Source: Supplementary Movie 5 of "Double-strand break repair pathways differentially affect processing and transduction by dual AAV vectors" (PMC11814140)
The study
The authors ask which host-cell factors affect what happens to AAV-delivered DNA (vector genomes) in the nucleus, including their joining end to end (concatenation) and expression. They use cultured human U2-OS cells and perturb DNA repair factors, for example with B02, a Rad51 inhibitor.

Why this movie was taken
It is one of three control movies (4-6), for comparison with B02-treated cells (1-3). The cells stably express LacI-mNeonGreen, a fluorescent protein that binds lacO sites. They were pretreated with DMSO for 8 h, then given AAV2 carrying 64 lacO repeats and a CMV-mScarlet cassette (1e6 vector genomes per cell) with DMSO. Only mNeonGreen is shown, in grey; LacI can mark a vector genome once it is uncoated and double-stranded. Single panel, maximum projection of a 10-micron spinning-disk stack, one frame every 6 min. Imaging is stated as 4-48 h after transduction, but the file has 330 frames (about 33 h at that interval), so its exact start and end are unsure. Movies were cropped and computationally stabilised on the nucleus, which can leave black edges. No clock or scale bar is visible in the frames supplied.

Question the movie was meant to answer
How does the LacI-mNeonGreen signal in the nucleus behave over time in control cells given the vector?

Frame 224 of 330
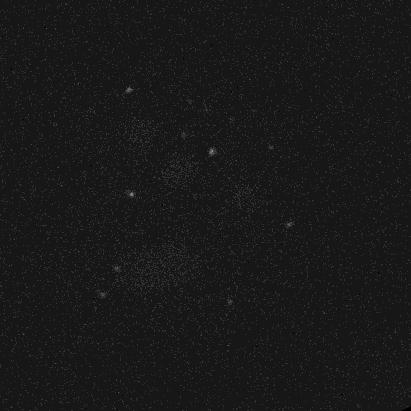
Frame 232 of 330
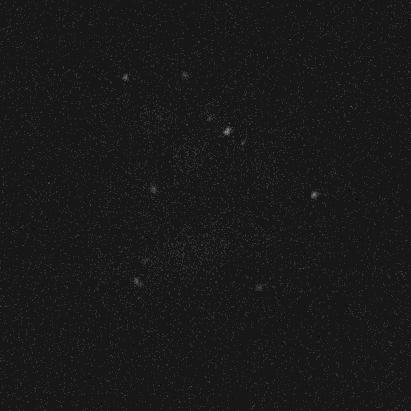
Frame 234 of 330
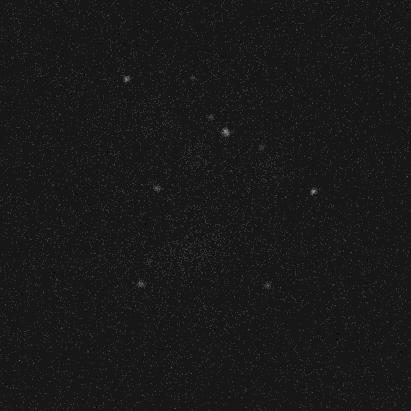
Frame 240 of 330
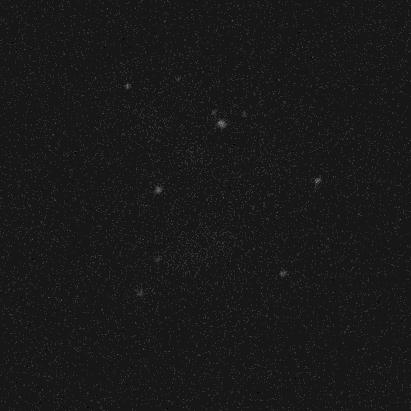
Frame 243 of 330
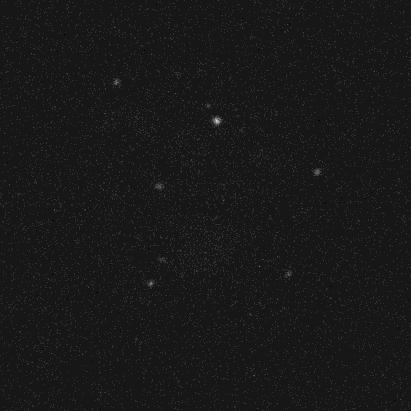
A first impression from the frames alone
One vector site gains LacI in two separate rises and becomes dominant without visibly absorbing a neighbour. Seen: the focus brightens around frames 238-244, is roughly steady to about frame 257, then brightens again by frame 264 and remains by far the brightest to the end. Faint flanking foci are still present at frames 264-273. Inference: discrete rises fit arrival or second-strand synthesis of unseen genomes, copying of the DNA, or cooperative LacI loading. If the added DNA was previously single-stranded or too weak to see, joining could occur without any visible focus fusion. The second rise overlaps gains at other sites, so only the first is reasonably site-specific. Display saturation hides the true size of the second.

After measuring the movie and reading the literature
Brightest vector spot brightens along with its neighbours
In this one nucleus the brightest spot of delivered viral DNA makes a modest early jump of ordinary size, and its larger second brightening is shared by all six spots that were followed, so two private gains of DNA at one site are not shown.

What could not be tested comes first. There is no DNA copy number, raw z-stack, cell-cycle marker or independent LacI measure, so the cause of any brightening is open.

The first reader saw one vector focus brighten twice and become dominant without absorbing a neighbour. I followed it and five others in the same nucleus.

The first rise is there. Between frames 238 and 244 the focus goes from about 2,550 to 5,630 units, before any clipping, and the gain is kept. Neighbouring faint foci stay separate and carry 450-900 units each, too little to supply it. But the spot tightens as it brightens, and a fitted spot gives only 1.5-fold. Relative to the other foci the step is 1.56-fold, against 1.97 in the same focus at frame 217, 1.95 in B and 1.61 in C. Its persistence, rather than its size, is unusual.

The second rise is mostly shared. All six hand-followed foci climb between about frames 246 and 270; the five measurable from the start gain 2.2 to 3.5-fold, this one 2.4. Automated tracking agreed for 5 of 6 foci backward and 3 of 3 forward, but lost several. One measurement goes the other way: with clipped pixels masked, this focus gains 3.1-fold and pulls further ahead of three others, so a private part is not excluded. The interval between rises is a slow climb. Later dominance comes partly from slower fading.

Background outside the nucleus is constant, which speaks against a gain change; better axial focus remains possible.

The other movies support this only in part. Many foci brighten in a common window in four of four opened. Tracked backward, 16 of 17 foci rise in Movie 1 and 13 of 13 in Movie 3; Movies 4 and 6 give 3 of 3 each, from 12 and 19 spots. Tracked forward the counts are mixed, 9 of 15 in Movie 3 and 5 of 53 in Movie 1, where nucleolar texture is probably counted as spots. I therefore claim a shared rise for this nucleus alone. A drain of free LacI into foci is not established: in Movie 3 foci brighten while diffuse signal barely changes.

The source paper says foci fuse and grow brighter, and reads this as concatenation. Figs 3 and 4 show no live intensity. The nearest paper, PMC12178803, explains differing AAV focus brightness by reporter amount and sees no rise with time.

Conclusion: one ordinary local rise, then a shared one. Two discrete DNA additions at one site are not shown. What remains is a caution: normalise brightness between foci before reading it as joining.

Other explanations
(a) Private gain of DNA at A, by arrival or second-strand synthesis of unseen genomes. First rise: for, kept, no visible donor; against, size ordinary, spot compaction explains part; about 0.2. Second rise: for, the masked fit climbs 2.86 to 4.50 relative to C/D/E; against, aperture ratio level and all six rise; about 0.1 as main cause. (b) Optical change at A (depth, blur, two unresolved spots): for, width 2.9 to 2.1 px and earlier up-down swings; against, gain also present at radius 8 px (2,988 to 6,779); about 0.3 for the first rise. (c) Imaging change over the field, or better focus on the nucleus, for the second rise: against, outside background constant, diffuse nuclear signal falls, timing differs between movies; axial focus cannot be excluded without stacks; about 0.15. (d) Fusion with a visible neighbour: flankers persist and are too dim; about 0.05. (e) Nucleus-wide copying or double-strand conversion of vector DNA: fits a shared rise of twofold or more; against, D and E return to their starting level by 315-330; no marker; cannot tell. (f) Change in LacI occupancy or supply: fits shared rise and shared later dimming; against, the Movie 3 mismatch and the early uncompensated diffuse loss; cannot tell from (e).

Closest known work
PMC12178803 (opened) is the nearest: live AAV2 genomes in U2OS cells marked by OR-EGFP on ANCH. Same: a fluorescent DNA-binding reporter on AAV genomes; the authors explain differing brightness by reporter amount, not genome clustering, after normalising to nuclear reporter. Different: self-complementary vector, 100 vg/cell, signal constant over time. PMC11814140 (opened; source): same movies, brightening reported and read as concatenation. What is left as new: in one nucleus, six of six followed foci brighten over a shared window with no fusion seen at A. Fusion was inspected frame by frame only around A. PMC2254608 (GFP-lac repressor against FISH) and PMC6146703 (biphasic adenovirus genome replication) were seen as abstracts only. Cervelli et al. 2008 was seen only as a citation.

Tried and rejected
Wrong seed coordinates in the first tracking discarded; a failed script redone. B lost at 273 and re-seeded; E lost at 240, 254 and after 326, frames ignored. Automatic tracks in Movies 4, 6 and 1 jump and were not used for step sizes. Pool script timed out, rerun. In my first version I wrote that diffuse LacI falls while foci rise in all four other movies: withdrawn, since over the counted window it falls clearly in Movies 1, 4 and 6 but hardly in Movie 3. Rise windows in other movies were chosen after seeing the traces. Comparison windows: rises in 0 of 5 (main 296-322) and 0 of 5 (Movie 6), but 1 of 7 (Movie 4), 6 of 16 (Movie 1), 2 of 11 (Movie 3), and 2 of 2 in main 205-231, too few to use. Forward tracking is mixed with nucleolar texture (45 of 53 'falls' in Movie 1). Clipping hides the true size of A from about frame 254. I screened a check for near-identical or abruptly changed frames and none was flagged.

